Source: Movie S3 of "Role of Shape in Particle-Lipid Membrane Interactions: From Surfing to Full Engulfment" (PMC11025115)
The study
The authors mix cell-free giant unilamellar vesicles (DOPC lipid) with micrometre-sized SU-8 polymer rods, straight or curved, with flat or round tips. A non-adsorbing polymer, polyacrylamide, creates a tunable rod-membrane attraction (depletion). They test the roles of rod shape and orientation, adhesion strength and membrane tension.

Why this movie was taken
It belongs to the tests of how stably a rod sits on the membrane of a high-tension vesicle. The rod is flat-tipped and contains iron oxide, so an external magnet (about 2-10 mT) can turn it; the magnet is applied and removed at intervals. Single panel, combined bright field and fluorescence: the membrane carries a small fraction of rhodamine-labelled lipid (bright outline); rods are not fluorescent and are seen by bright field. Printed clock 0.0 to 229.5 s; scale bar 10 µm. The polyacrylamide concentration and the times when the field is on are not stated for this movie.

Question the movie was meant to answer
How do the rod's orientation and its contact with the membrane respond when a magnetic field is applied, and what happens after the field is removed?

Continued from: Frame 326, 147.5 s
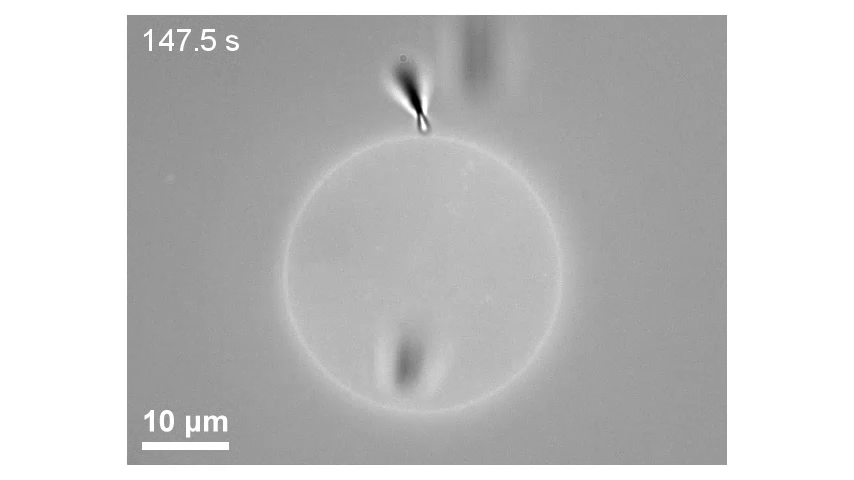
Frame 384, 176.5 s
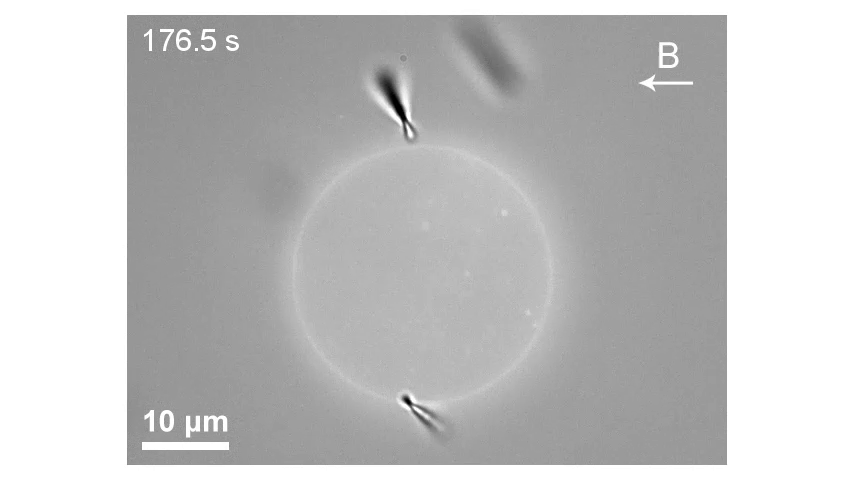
The first rod keeps its tip contact without a field arrow for 51 s after release, and a new field has only just begun to act. Its axis rocks from about 18° off perpendicular to 30–35° and back, while its tip drifts about 2 µm along the fluid bilayer; the remaining gap fits focusing on a narrower, 30 µm section.

At 176.5 s the arrow appears, pointing along the local surface. The third rod started half a second earlier and has turned about 35°. The first rod has also turned about 10° toward the arrowhead in the last second, with its tip sliding about 1 µm the other way, so it is too early to say whether adhesion across the flat tip resists the torque.

The second rod changes most, and it starts before any arrow. From about 170.5 to 174.5 s its outer end moves roughly 5 µm outward, from over the cap to outside the outline, while the third rod has not turned. One part stays sharp on the outline, so the rod probably slides along the fluid membrane toward the equator while still lying on it; what drives this is unknown, perhaps the pull of an approaching magnet. It then swings roughly 40° with the third rod, suggesting shared torque. Its outer end reaches about 18–19 µm from the vesicle centre, which a rod of its length, about 7 µm, could do while tangent to the sphere, so peeling is not needed. The membrane shows no dent.

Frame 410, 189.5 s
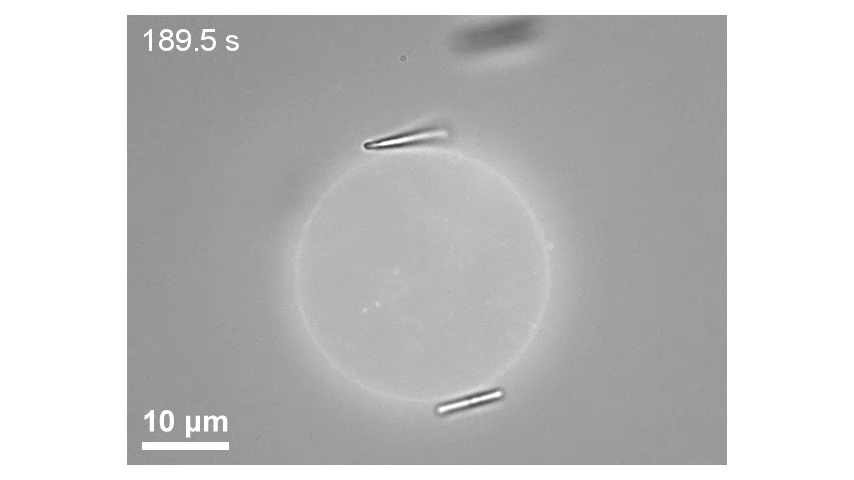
Magnetic torque lays the first rod down again, the second reversal from tip contact to side-on. The rod swings about 70°, mostly between 178.5 and 183 s, its outer end toward the arrowhead while the formerly adhered end slides about 4 µm the other way. It settles within a few degrees of the local tangent. The third rod makes the same turn about 2 s sooner, so tip adhesion or drag near the membrane may have slowed the first rod without holding it, although the rods' magnetic moments could differ.

All three rods end roughly 10–15° past the arrow, so the true field probably differs from the drawn direction and the overshoot need not reflect adhesion. The second rod is now sharp along its length and nearly tangent, as expected if it stayed on its side throughout. The roughly 1–2 µm gaps fit a narrower vesicle section, and the membrane shows no dent. The arrow went at 188.0 s, but no rod has reoriented in the 1.5 s since, so this cannot yet test whether side contact holds.

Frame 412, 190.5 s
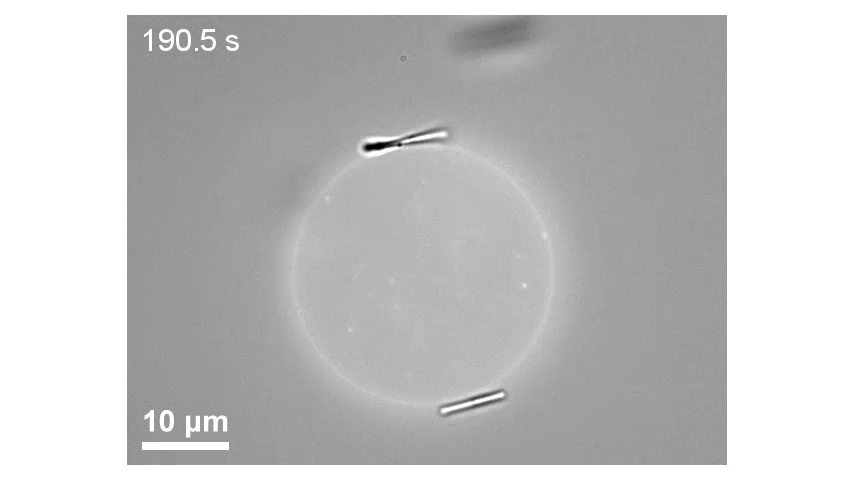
All three rods keep their orientations over this second with no field arrow present, so one second is too short to show that side contact holds by itself; no rod has begun to turn. The vesicle section narrows to about 27 µm, then widens to about 30 µm through refocusing.

That refocus gives better evidence that the first rod lies on its side. Its contrast now flips about 4 µm from the formerly adhered end, where the rod crosses the focal plane, and this point lies within about half a micrometre of the membrane and parallel to it. The earlier gap therefore does not imply detachment: the formerly adhered end lies farther from the equator, with a slope of perhaps 20–30°. A rod can slope this way and still be tangent to a sphere, so depletion adhesion probably holds its middle.

The second rod blurs and resharpens uniformly, so it lies nearly level. The membrane shows no dent.

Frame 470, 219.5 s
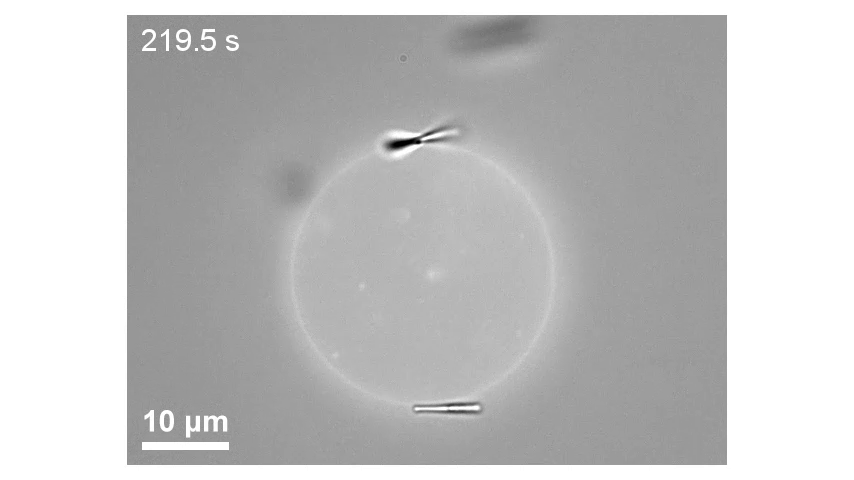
The first rod keeps its side-on contact for about 30 s with no field arrow present, repeating the hold after the second field. Side contact therefore holds without the magnet, although the 190.5 s frame was too early to show it.

The rod swivels rather than lifts. By 205–210 s its image tilts to about 35° and shortens, to about 7 µm at 205 s, then lengthens and flattens to roughly 12–15°. Throughout, the point where it crosses the focal plane stays on the membrane outline. Turning about 50° within the sloping membrane plane predicts roughly this combined tilt and shortening. That crossing point also moves 2–3 µm along the bilayer, as expected for adhesion to a fluid sheet.

The second rod rocks through the tangent, ending nearly parallel to the outline after drifting about 3 µm. The third rod holds its direction within about 2°, less than a free rod of this size would be expected to, so it has probably settled near the glass and is no reference for unhindered rotation. The membrane shows no dent.

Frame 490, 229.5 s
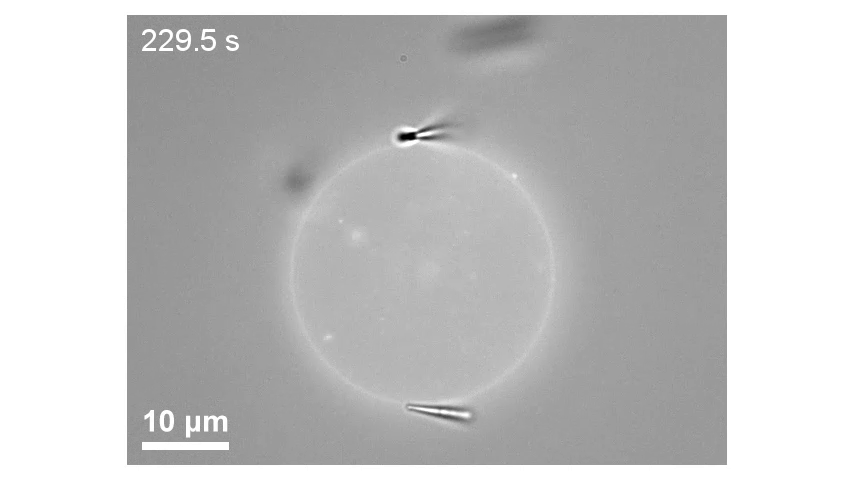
The first rod stays down to the end of the movie, about 41 s with no field arrow present, while still moving on the fluid membrane. Its image shortens from about 9 to about 7 µm, and its projected tilt barely changes. The vesicle section stays at 30 µm, so refocusing is an unlikely cause, and the rod probably leans about 40° or more out of plane. Turning within the sloping membrane plane alone should also raise the projected tilt to about 35°, as it did at 205 s. The point where it crosses the focal plane now lies about 0.7 µm outside the outline, so the contact has probably shifted along the rod toward the vesicle's equator, or one end has partly lifted; blur hides which. It has not returned to its tip.

The second rod swings to about 13° in projection at 228 s, then relaxes to about 8°. Its inner end stays on the outline, while its blurred outer end, about 2 µm outside, may follow the vesicle toward its wider equator.

Throughout the movie, the first rod switches between side and tip contact only while the field acts, twice each way, and keeps whichever contact it was given. Both contacts thus appear at least metastable over tens of seconds. Which is lower in energy remains untested; depletion predicts the side. No dent is resolved, so any wrapping is shallow.

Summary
Polyacrylamide depletion presses the rod onto a tense, fluid DOPC vesicle, while magnetic torque on its iron oxide changes how it sits. The opening card names the two postures tip-wrapped and side-wrapped. The rod starts side-on (0 s) and stands on its tip by 11 s under the first field (arrow 3.5–14.5 s). With no field arrow, it keeps tip contact from 15 to 81 s, rocking about a nearly fixed site. A second field (81–92 s) lays it nearly side-on by 86.5–89 s, and it holds this posture, field-free, from 92.5 to 113 s. A third field (113.5–124.5 s) peels it up at 115–120 s, and tip contact persists field-free from 125 to 176 s. A fourth (176.5–187.5 s) lays it down by about 184 s, and it stays down from 188 to 229.5 s. Adhesion therefore seems to hold either contact, while membrane fluidity allows sliding and turning. The vesicle stays circular without visible dents, as expected for high tension and shallow wrapping. Its apparent width changes are best explained by refocusing.

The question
The movie answers this clearly in qualitative terms. The field rotates the rod between side and tip contact, twice each way. After release, the rod keeps the contact it was given: tip at 15–81 s (60.0 s frame) and 125–176 s (147.5 s frame), side at 92.5–113 s and 188–229.5 s (219.5 s frame). The 115–120 s frames show peeling best (115.5 s frame). Gaps seen at the tip came and went with focus, so detachment is not supported. Both contacts are thus at least metastable over tens of seconds. In the paper's Movie S2, round-tipped rods tip over without a magnet after some 20–27 s of tip contact, which suggests that the flat end supplies the barrier here. Energies, longer lifetimes and dependence on attraction strength are not answered, and only one rod was followed clearly.

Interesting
1. The tip-standing rod leans perhaps 40–45° (136.5–147.5 s) without falling, always to the same side in depth. Edge contact may suffice, an unresolved dent may hinge the tip, or the rod's weight may pull it over if that side is down. I am moderately sure of the lean, unsure of the cause. Confocal stacks, varied polyacrylamide and round-tipped rods would test this.

2. Adhered rods slide and swivel: the tip drifts about 2 µm field-free (160–175 s), the second rod slides about 5 µm around the vesicle before the fourth arrow appears (170.5–174.5 s), and the side-on rod turns through perhaps 50° (189.5–219.5 s). A fluid bilayer probably carries the contact, making adhesion strong normally but weak against sliding. I am fairly sure of the motion. Tracking rods on gel-phase membranes would test fluidity's role.

3. The drawn arrow is not an exact record of the field. All three rods jump at 13.5–14.0 s, a second before the first arrow goes; the third rod turns at 176.0 s, before the fourth appears; and the light dims at 115.0–116.5 s, when the rod's turn stalls, probably as the magnet moves. Pauses and overshoots are therefore weak evidence for adhesion, though the long holds are not affected by a second's error. I am fairly sure of the timing. A field sensor recorded with the images would settle it.

